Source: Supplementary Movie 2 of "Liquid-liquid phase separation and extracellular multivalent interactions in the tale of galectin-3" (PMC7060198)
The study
Galectin-3 is a sugar-binding protein with a structured carbohydrate-recognition domain and a disordered N-terminal domain (NTD). The authors use purified protein, microscopy, NMR and turbidity assays to ask how the NTD takes part in galectin-3's ability to clump glycosylated molecules together.

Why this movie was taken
It is part of the basic physical description of the isolated wild-type NTD in solution. There are no cells. The sample is 1 mM NTD with 150 mM NaCl, held at 35 °C on a temperature-controlled microscope stage. It is a single greyscale transmitted-light view with no fluorescent marker; the methods describe a 40× long-working-distance objective for micrographs. The paper calls the round bodies formed by this protein condensates. No clock or scale bar is visible in the frames supplied, and the frame interval, total duration and scale are not stated. The black side bands are not part of the sample.

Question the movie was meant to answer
How do individual NTD condensates behave over time at this temperature, and what, if anything, happens when they meet?

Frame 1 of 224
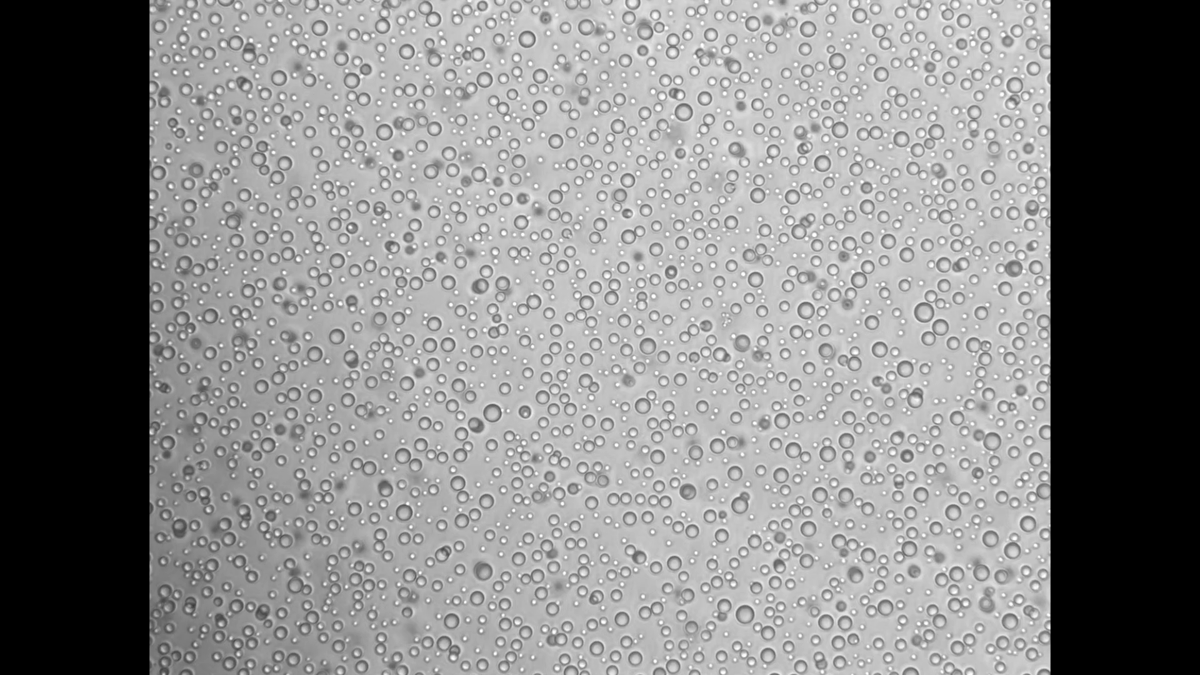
Galectin-3's N-terminal domain has already condensed out of solution: many hundreds of discrete, protein-rich bodies sit in a more dilute protein solution, and the difference in refractive index between the two phases makes them visible without a label. In the full protein, this disordered tail, rich in proline, glycine and aromatic residues, is joined to the folded carbohydrate-recognition domain. Here it is alone, without glycan or cells, so tail–tail contacts must be enough for condensation at 1 mM, 150 mM NaCl and 35 °C. Those contacts are probably weak and multivalent, with aromatic side chains contributing, though this view cannot identify them.

Nearly every condensate is circular in outline, as expected if interfacial tension sets its shape, and sizes run from tiny dots to much larger spheres, so the population is mixed. Most share one focal plane, probably because they are denser than the solution and have settled near the glass; the dark, blurred ones lie at other depths and may still be sinking.

Roundness alone does not prove fluidity, and some apparent contacts may be overlaps in depth. The test is what follows contact: liquid droplets should merge and become round again, while gelled particles should stick as clusters. Slow growth without contact would suggest Ostwald ripening.

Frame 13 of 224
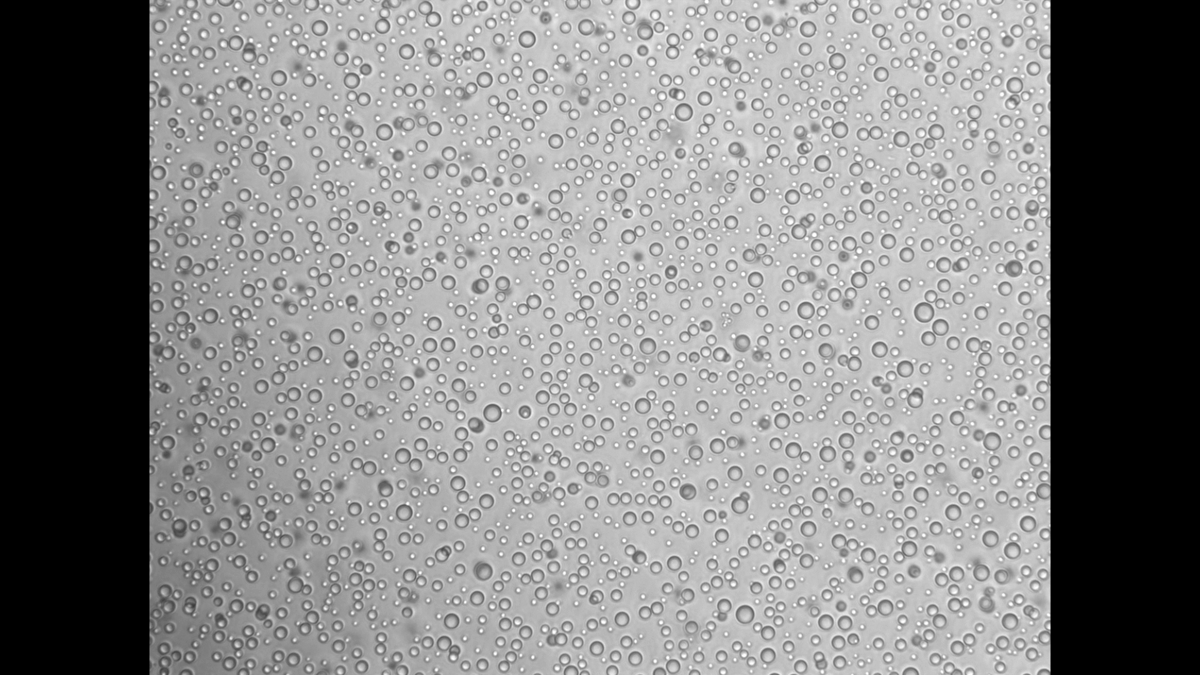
The movie repeats one recorded image through this interval, so the condensates' stillness says nothing about the protein. Every body, from the tiniest to the blurred ones outside the shared plane, keeps the same position, size and blur, although small suspended protein droplets should at least jitter by Brownian motion.

Close neighbours with separate, round outlines therefore do not argue against fluidity, and the absence of growth does not argue against ripening. The largest condensate and the big one beside it are near each other but not clearly in contact: their dark rims are parted by about a quarter of the larger one's diameter, so nothing can yet be read from their staying two bodies. Whether the blurred condensates are sinking, and whether the crisp ones rest on the glass, also stays open.

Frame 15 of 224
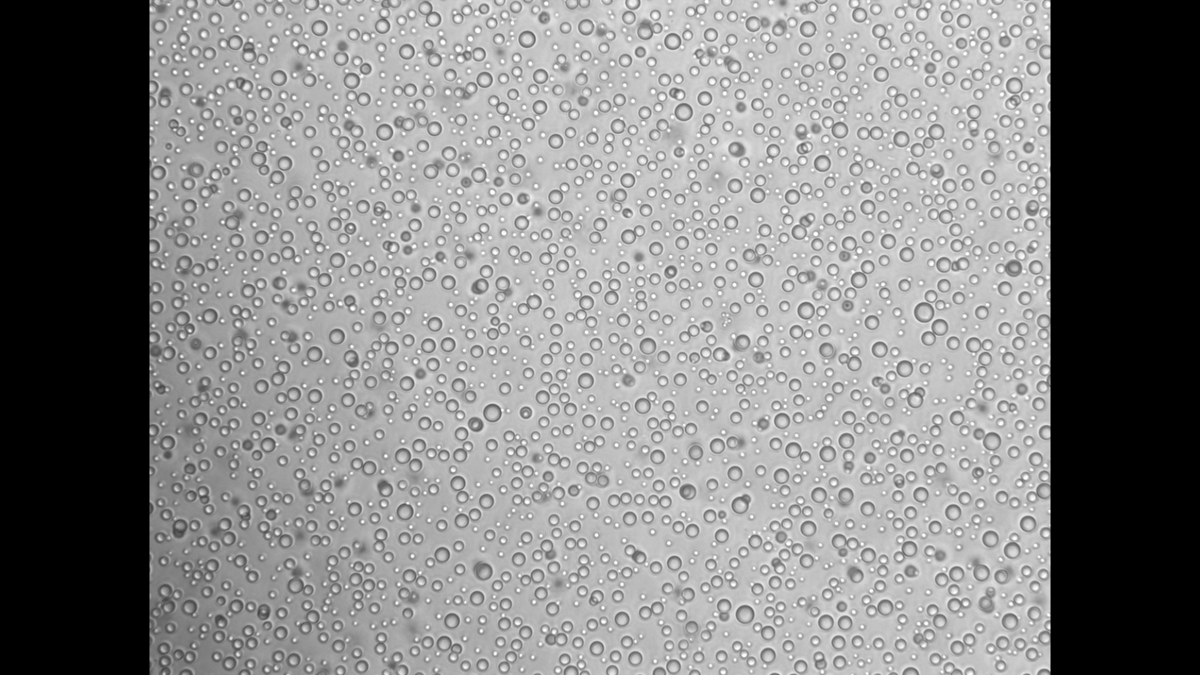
The condensates are fusing, the most direct sign that this protein phase is liquid. In at least seven places, close or overlapping bodies are replaced by one larger sphere. In the clearest cases both partners had crisp rims: a pair near the top just right of the middle, another left of centre, and a small condensate that joins a larger one just below the centre. The products are already as round as unfused neighbours and no neck is caught, so tension-driven flow probably finishes between two recorded images, as weak tail–tail contacts break and re-form.

Other condensates are arriving in the shared plane, probably by sedimentation of the dense phase. An isolated body that was dark-centred now has the crisp rim of its neighbours at almost the same place. The settled bodies around it keep their places and sharpness, so a focus change does not explain it, although the view cannot show whether travel is up or down. Suspended bodies shift sideways while most settled ones do not, so the settled ones are probably held weakly by the glass.

Fusion between two settled bodies means that contact does not always need a newcomer.

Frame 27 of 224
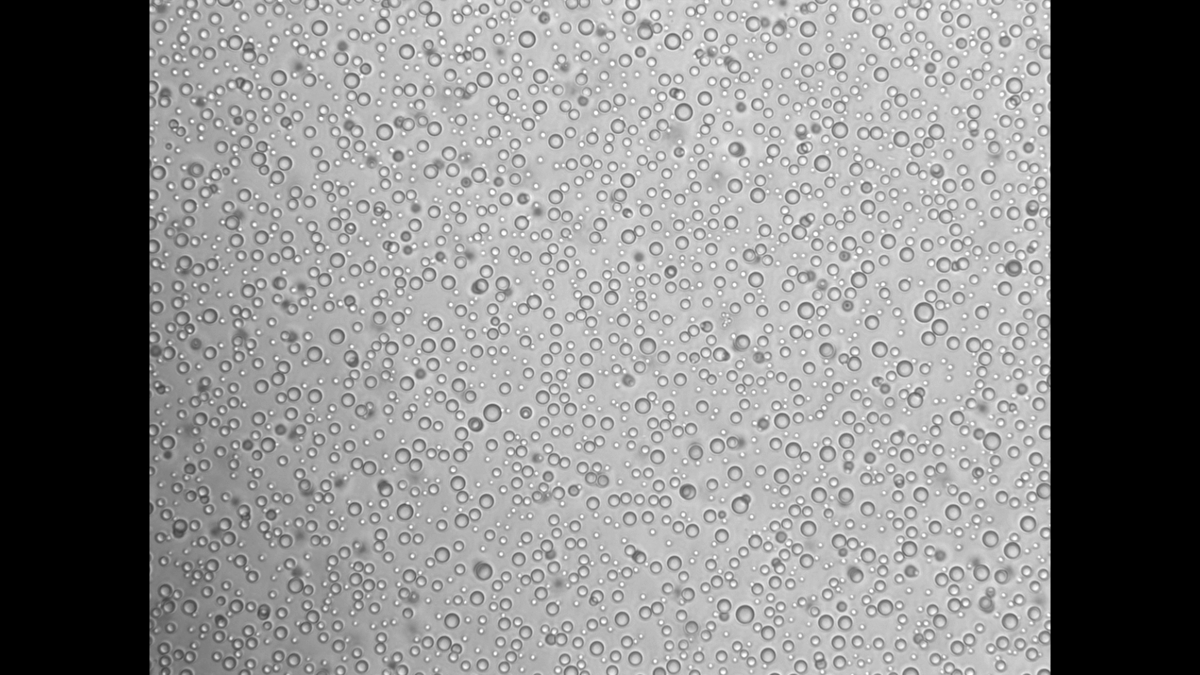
The condensates show no detectable change over this interval: none fuses, grows, shrinks, settles or shifts sideways. Even the tiniest ones and the blurred ones suspended at other depths, which should jitter by Brownian motion, keep the same positions and the same degree of blur.

Such complete stillness, right after many bodies had moved or merged in a single step, means that the movie is holding one recorded image across these frames, so it says nothing about the protein.

Touching neighbours that stay separate here therefore do not count against fluidity, and the absence of growth does not count against ripening.

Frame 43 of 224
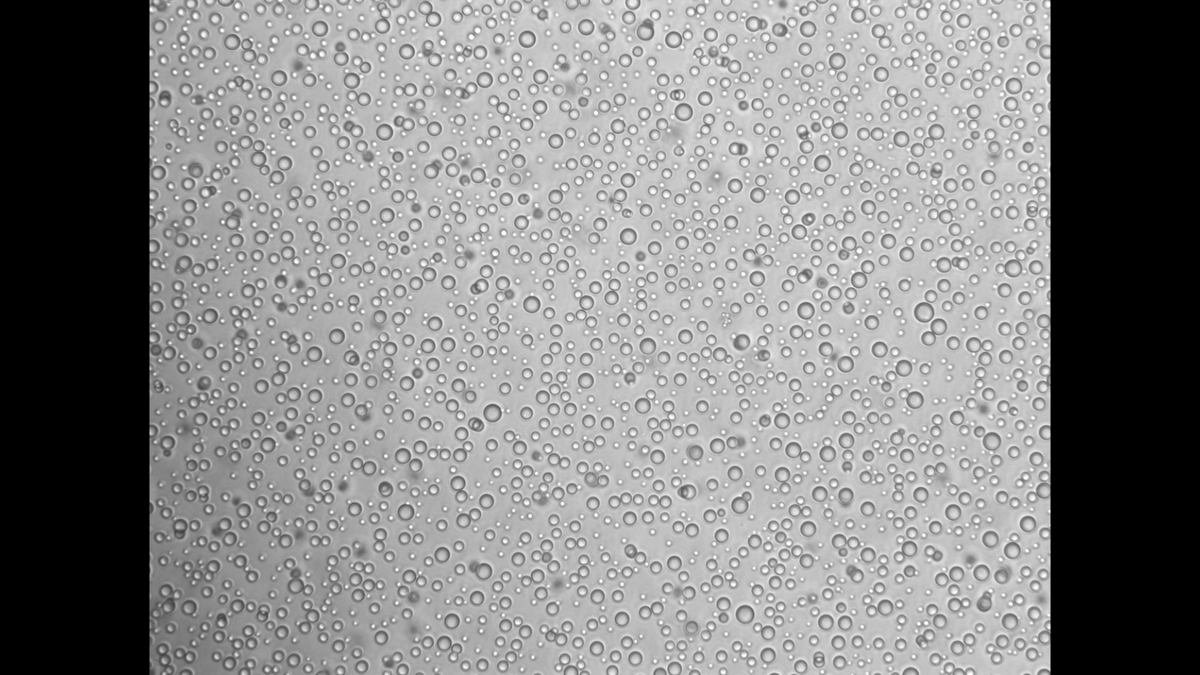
The N-terminal domain condensates keep fusing, in two real steps, with at least a dozen mergers. Just left of the centre, two crisp-rimmed bodies of unequal size become one larger sphere, and just above the centre a smaller one is taken up by a large neighbour. In the left half, two touching condensates of similar size are replaced by one rounder, larger body between their old positions. On the upper side of the largest condensate, a small sphere also takes up a tiny one beside it. No neck is captured and the products are round at once, so interfacial tension probably drives the merger and rounding faster than the images are taken.

Settling continues too: several dark-centred bodies now have crisp rims at nearly the same lateral positions, and somewhat fewer blurred ones remain. Newcomers supply some contacts, but many merging pairs were already settled side by side, so drainage of the solution between them or small movements must also bring bodies together. The changes come between held images, so no rates can be read.

Many close pairs stay separate, including the largest condensate and its neighbour, whose rims remain farther apart than those of pairs that merge. I see no clear ripening.

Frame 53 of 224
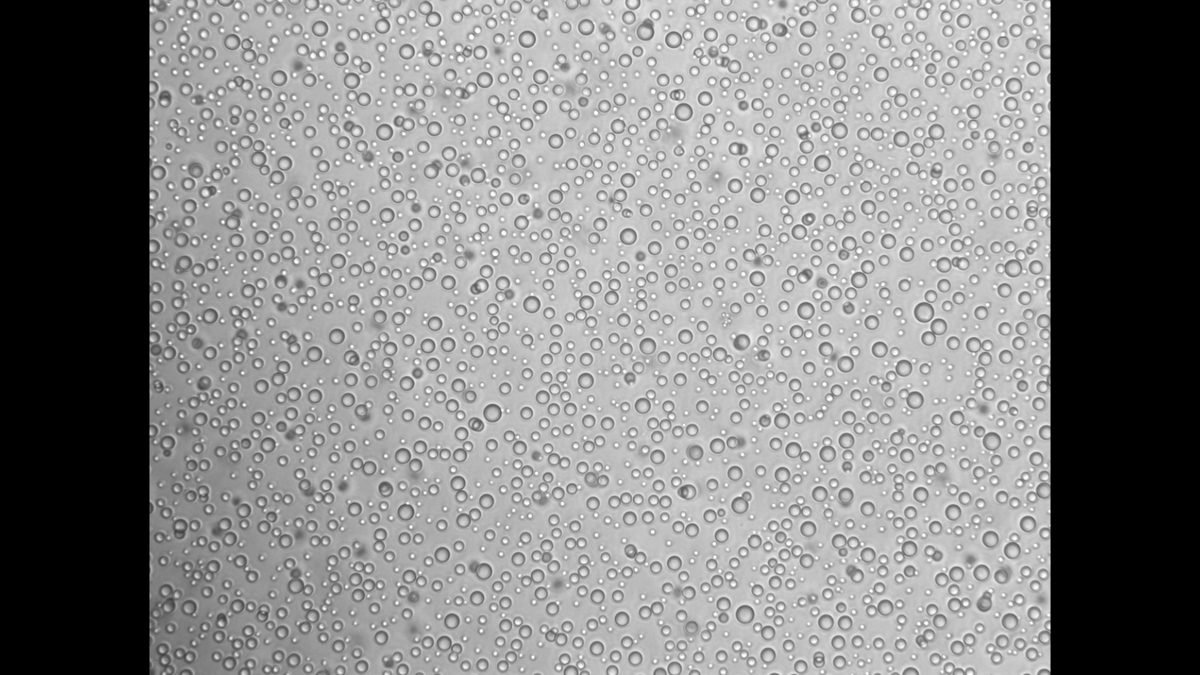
The condensates show no detectable change over this interval: none fuses, grows, shrinks, settles or drifts. Even the small bodies and the blurred ones suspended away from the shared plane keep exactly the same place and blur, although they should jitter by Brownian motion, so this is another held image and not an arrest of the protein.

The pairs that still touch or overlap therefore give no new evidence for resistance to fusion. They may simply not have had time to drain the solution between them, or may lie at different depths. The case for fluidity still rests on the mergers seen at the earlier real steps, and the next real change will be the better test.

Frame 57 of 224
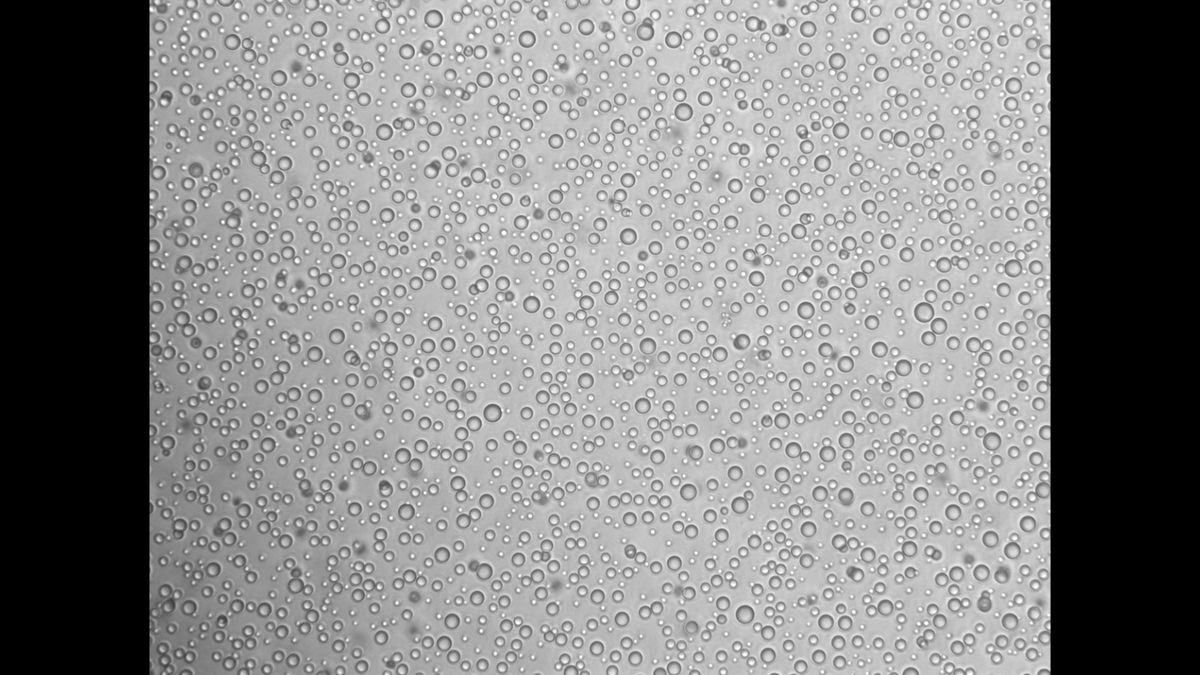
The condensates are fusing again, which strengthens the case that this protein phase is liquid: I count at least nine mergers in this one step. Near the top, right of the middle, two crisp, touching condensates of similar size become one sphere of roughly their pooled volume, centred between them. Beside one of the larger left-of-centre condensates, two overlapping bodies are likewise replaced by one smooth, larger sphere, and below the middle a body with a dark partner becomes a single round one. The gain in size favours pooled volume over one body hiding behind the other. The mergers finish within one recorded step with no neck caught, so interfacial tension probably outpaces the imaging.

Overlap does not always end this way: left of centre, one dark, overlapped pair now shows two sharper, distinct outlines, so the upper one probably settled past its neighbour. Some blurred bodies shift slightly, while most in-focus ones hold position. New contacts come both from such arrivals and from settled neighbours already lying side by side. The largest condensate and its neighbour stay apart, and ripening is still not evident.

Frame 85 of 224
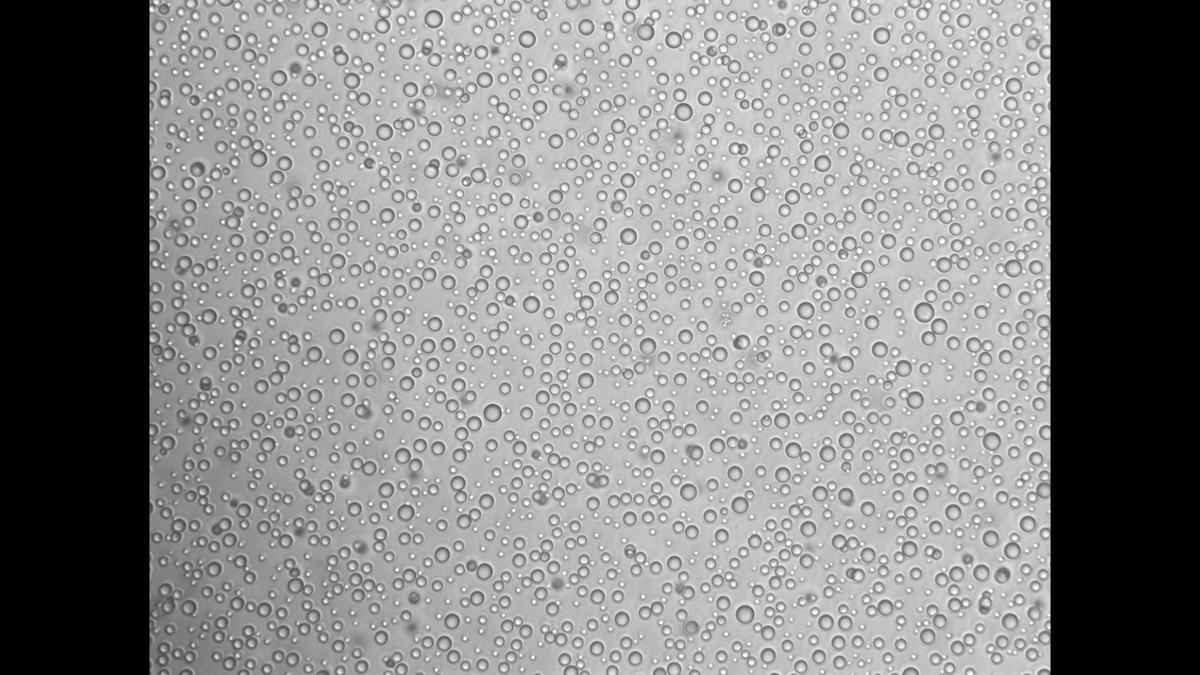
The N-terminal domain phase is still coarsening by fusion, with at least a dozen mergers in two real steps separated by held images. In the first step, left of centre, a tightly overlapped, dark-edged pair is replaced by one smooth sphere that stays round in the next, and toward the right edge two crisp, touching bodies become one. In the second, nearer the left edge, two close bodies are replaced by one larger sphere between them. Again no neck is caught, so tension-driven flow probably finishes between recorded images; where the size gain is slight, one body slipping out of an overlap remains possible.

Several blurred bodies sharpen or drift slightly, so settling continues to supply partners, but most settled condensates keep their places, probably because the glass limits their movement.

The largest condensate and its neighbour have stayed distinct through several real changes. Their rims never come as close as those of pairs that merge, so a remaining gap explains this without any need for gelling. Isolated small bodies show no obvious shrinkage, so ripening remains unsupported.

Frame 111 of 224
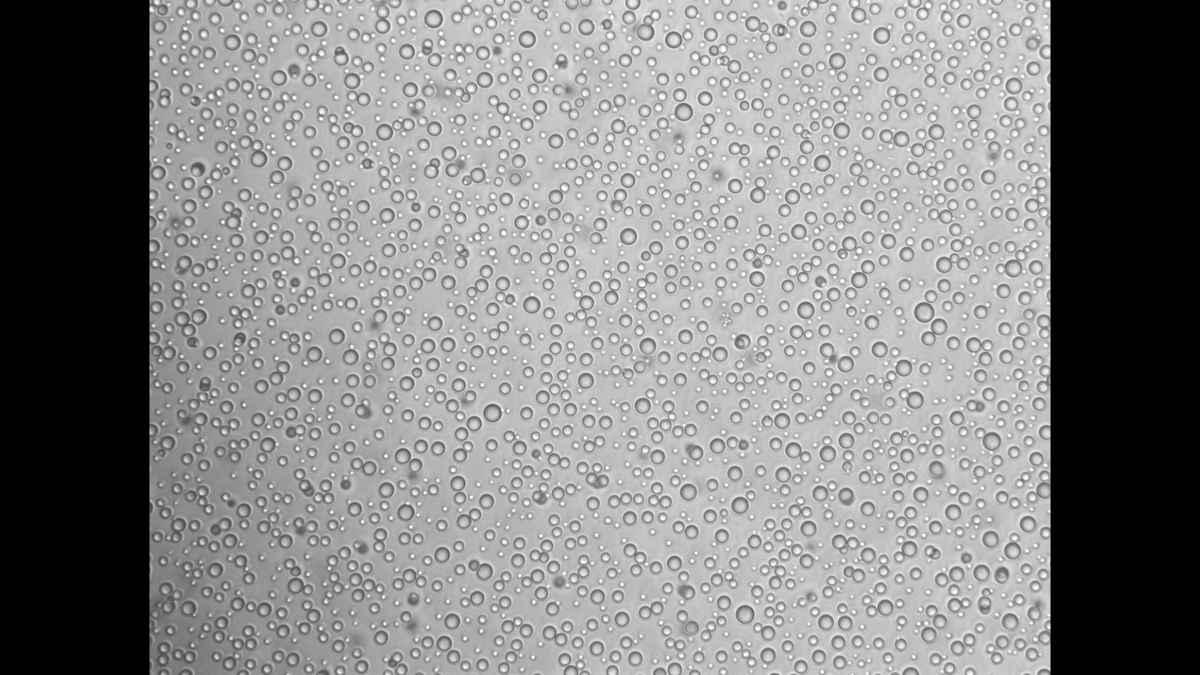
The N-terminal domain phase coarsens a little further in one real step, with at least four new fusions. Left of centre, a small crisp condensate and its larger neighbour give way to one bigger sphere. Near the left edge, a large condensate grows as the small body beside it disappears, and low in the field one member of a tight group takes up the one touching it. Below the middle, a dark-edged overlapped pair becomes a single clean sphere beside its old neighbour. That last case could partly be a change in depth, but the crisp pairs support pooling of liquid protein.

Settling also continues: several dark bodies outside the shared plane shift slightly sideways or sharpen, while most settled condensates around them keep their size and place.

The largest condensate and its neighbour remain round and distinct, still with a visible gap between their rims. Small isolated bodies persist without obvious shrinkage, so coarsening appears to depend on encounters, not ripening.

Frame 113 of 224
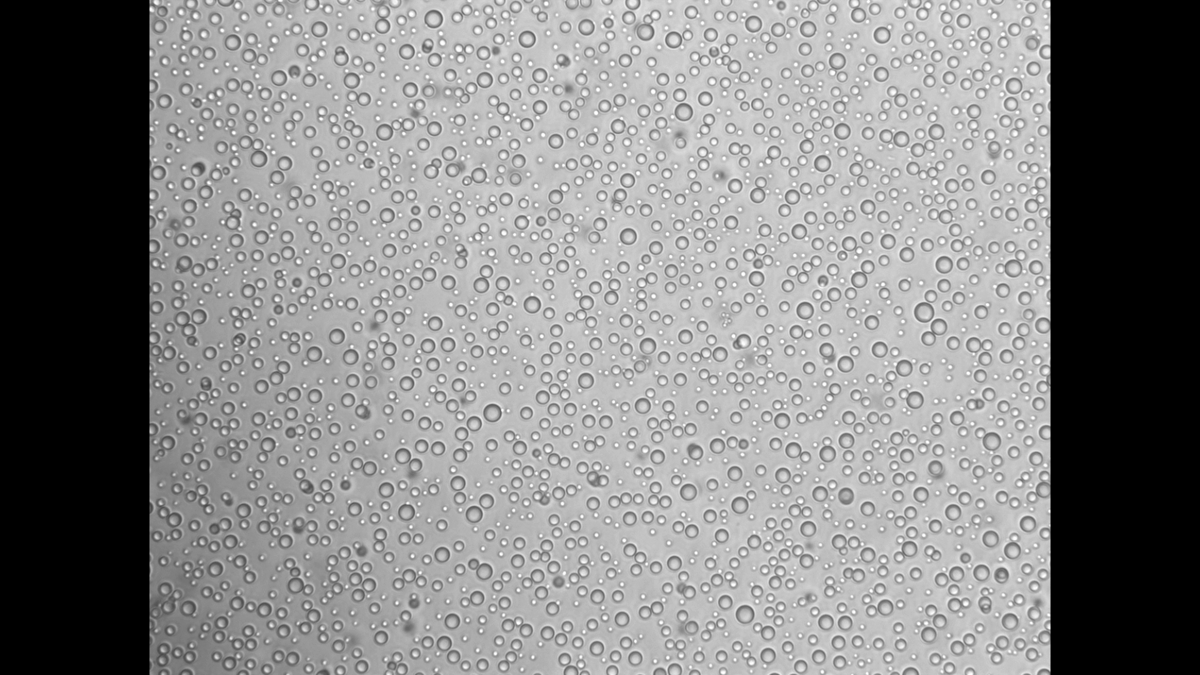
The N-terminal domain condensates continue to fuse, with at least five mergers in this single step, most between bodies already settled in the shared plane. Left of centre, a small sphere vanishes as its sharp-edged neighbour becomes larger. Farther down, two adjoining condensates of unequal size are replaced by one bigger, round body, and at the right edge two crisp, touching ones become one. These products are roughly as large as pooling both volumes would give, and the partners had crisp rims, so merging fits better than an overlap sliding apart. No neck is caught, again consistent with tension-driven flow finishing within one recorded step.

Settled neighbours that hardly move can merge, perhaps once the solution between them drains or they creep slightly.

Elsewhere, a dark body slides from over a larger condensate to its edge, and other dark bodies shift or sharpen, so settling and displacement continue. The largest condensate and its neighbour remain distinct and apart, which is no sign of gelling.

